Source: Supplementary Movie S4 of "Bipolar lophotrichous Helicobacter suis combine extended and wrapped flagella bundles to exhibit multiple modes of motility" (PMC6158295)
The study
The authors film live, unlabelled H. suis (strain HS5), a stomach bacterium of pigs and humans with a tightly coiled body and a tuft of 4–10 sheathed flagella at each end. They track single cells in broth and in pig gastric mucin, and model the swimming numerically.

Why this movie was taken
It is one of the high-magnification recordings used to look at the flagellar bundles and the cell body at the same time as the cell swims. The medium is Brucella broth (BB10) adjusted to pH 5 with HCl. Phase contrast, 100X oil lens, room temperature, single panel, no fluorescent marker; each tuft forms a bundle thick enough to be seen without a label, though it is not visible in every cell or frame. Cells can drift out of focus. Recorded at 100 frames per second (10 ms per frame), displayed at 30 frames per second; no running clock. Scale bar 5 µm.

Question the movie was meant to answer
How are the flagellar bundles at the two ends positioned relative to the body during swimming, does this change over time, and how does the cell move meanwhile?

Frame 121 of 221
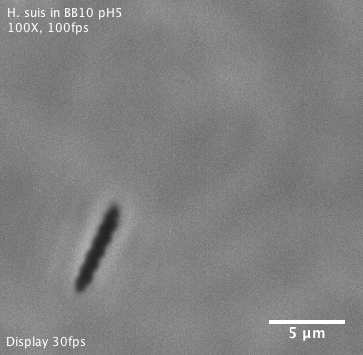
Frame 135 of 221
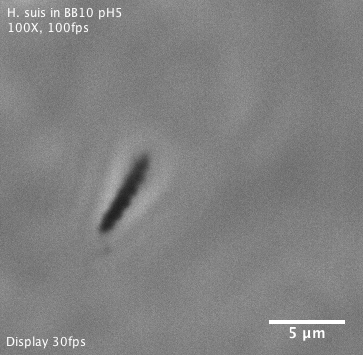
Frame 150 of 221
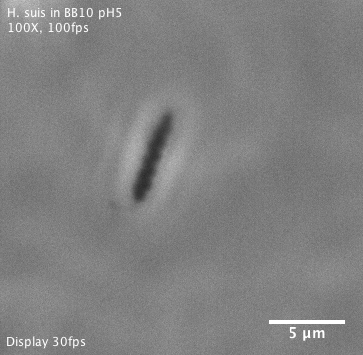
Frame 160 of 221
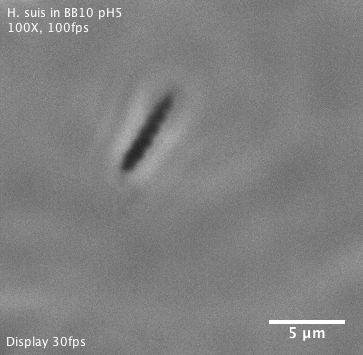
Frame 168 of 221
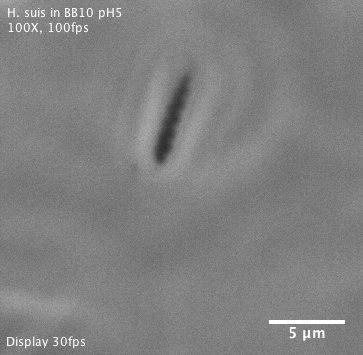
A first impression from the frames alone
Fast straight swimming with no visible body roll, wobble or bundle rotation. After reversing, the cell moves upper pole first at about 25 µm/s. The trailing strand keeps its place and bent shape from frame to frame, and the body coils do not visibly roll. A folded leading tuft was inferred to pull. However, a free swimmer must have zero net torque, so one rotating tuft should make the body counter-rotate. An extended rear bundle and a wrapped front bundle should turn in the same sense in the lab and add their torques. No simple bundle arrangement therefore gives fast thrust with no roll. Options are stroboscopic locking near 100 Hz or a multiple, balancing torque from an undetected rotation, or passive transport by flow. Motion close to the body axis argues against flow. The crisp strand argues against fast rotation, unless the exposure was very short.

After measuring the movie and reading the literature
A seemingly non-rolling swimmer may be strobe-frozen
For about 0.15 s one fast-swimming stomach bacterium seems not to turn at all, which the paper reads as a resting tail bundle; the direction of body roll before and after, compared with one cell in a faster movie, suggests it may instead have been spinning about once per camera frame, but this has not been tested directly.

The test that would settle this, the same state filmed much faster with known exposure, is not available. What follows rests on one episode in one cell.

After its reversal the focused cell swims upper pole first at 20-27 µm/s along its axis (frames 126-138). The reader saw no roll and a strand that keeps its place. That is correct: the coils' phase drifts at only -0.54 ± 0.15 Hz in frames 125-139, while the same measurement finds -29.9 and +11.8 Hz elsewhere in the movie. The background does not travel with the cell.

The event is already published. Movie S2 is frames 129-133 of this movie (5 of 5 frames), and Fig 1D shows it. The authors describe 0.17 s with little body rotation, a resting rear bundle and thrust from the wrapped bundle.

A 100 fps recording cannot tell no rotation from one turn per frame. Movie S3, at 343 fps, can. Its single cell has body waves running opposite to swimming in 37 of 37 fast windows, and dropping frames reverses the apparent direction in 6 of 26 windows. In S4, outside the freeze, 14 of 17 windows run in the forbidden direction, which one hidden turn per frame corrects. The entry to the freeze reads as a smooth spin-up from -20 to about -100 Hz as the cell accelerates; otherwise roll flips by 86 Hz in one frame and vanishes at top speed. The paper lists two broth runs at 82 and 92 Hz, and its model with only the wrapped bundle turning gives about 2.7 µm/s by my arithmetic.

Several measurements go the other way. The hidden-turn rates give only about 0.3 µm per turn, against 0.7-0.8 in S3; S3's fit would predict roughly 23-33 Hz at these speeds. The last two S4 windows fit ordinary unaliased roll. The rate must stay within about 1 Hz of the frame rate for 15 frames. Just before one reversal in S3, two short windows show 15-20 µm/s with only 3-7 Hz. The strand could not be shown to turn with the body.

Seen: the stillness, the wrong-direction waves, the spin-up pattern. Untested: the true rotation rate, the exposure, and whether either bundle was turning. I put aliasing at about 70% and the paper's reading at about 20%. If aliasing is right, Fig 1D does not show a resting bundle; the wider idea that wrapped flagella push still has support from Campylobacter jejuni. The reader's argument that a crisp strand excludes fast rotation holds only for a long exposure; the one check made, pole sharpness, leans modestly towards a short one.

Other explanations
(a) Real state, the paper's reading: rear bundle rests, wrapped front bundle drives, body hardly rolls; about 20%.
For: simplest look of the frames; sizes of V/roll elsewhere in S4 and the two slow-roll S3 windows; wrapped-only swimming exists in Campylobacter jejuni.
Against: one entry event with an 86 Hz jump and wrong-direction roll in 4 of 6 windows after the freeze. The paper's Eq. 4 with the extended bundle stopped and 2000 pN nm on the wrapped bundle gives about 2.7 µm/s and 4.8 Hz of roll (my arithmetic; torque and wrap geometry are assumed in that model), against 20-27 µm/s and under 1 Hz.

(b) Balanced torques from two active bundles; about 8%. For: would hide roll at speed. Against: both EW models in the paper add roll of the same sign. Not tested in the pixels, since bundle rotation is not resolved.

(c) Passive transport by flow; about 2%. For: no visible motor action. Against: background patches stay nearly put (low contrast) and motion follows the body axis after a reversal.

(d) Duplicated or frozen frames: excluded. The cell moves about 2-5 px every frame and frame differences show normal noise.

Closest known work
Nearest: PMC6158295 (opened, the source): same event (Fig 1D, S2), read as a resting rear bundle with no marked body rotation. What is left as new is only the doubt: a roll-direction check against S3 that suggests aliasing.
PMC7332011 (opened in passages): C. jejuni wraps the leading flagellum; filaments turn at about 100 Hz, measured at 1600 fps, with 400 fps chosen as enough to capture 100 Hz; singly flagellated wrapped cells swim about 40% slower than unwrapped ones in viscous medium. Wrapped thrust is real there; no non-rolling run was seen in the parts read.
PMC10058440 (opened in passages): review from the source group; repeats that wrapping adds propulsion and that H. suis has the fastest body rotation; nothing on this event in the parts read.
PMC5711944 and PMC9021275 (abstracts only): wrapped mode in lophotrichous cells.

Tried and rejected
Strand side against body phase was not significant (R² 0.11, p 0.29 in frames 143-165; R² 0.19, p 0.15 in frames 123-142), so co-rotation of strand and body is not shown. Body-axis wobble against phase was weak (p 0.06-0.17). The first S3 tracking failed on background and was redone. Lower edge contrast in the freeze (6.4 against 8.0-8.6) could be motion blur or defocus and was not used. Roll in S1 and S5 was not measured. Whether the 12 Hz roll in frames 76-109 is itself aliased was left open.

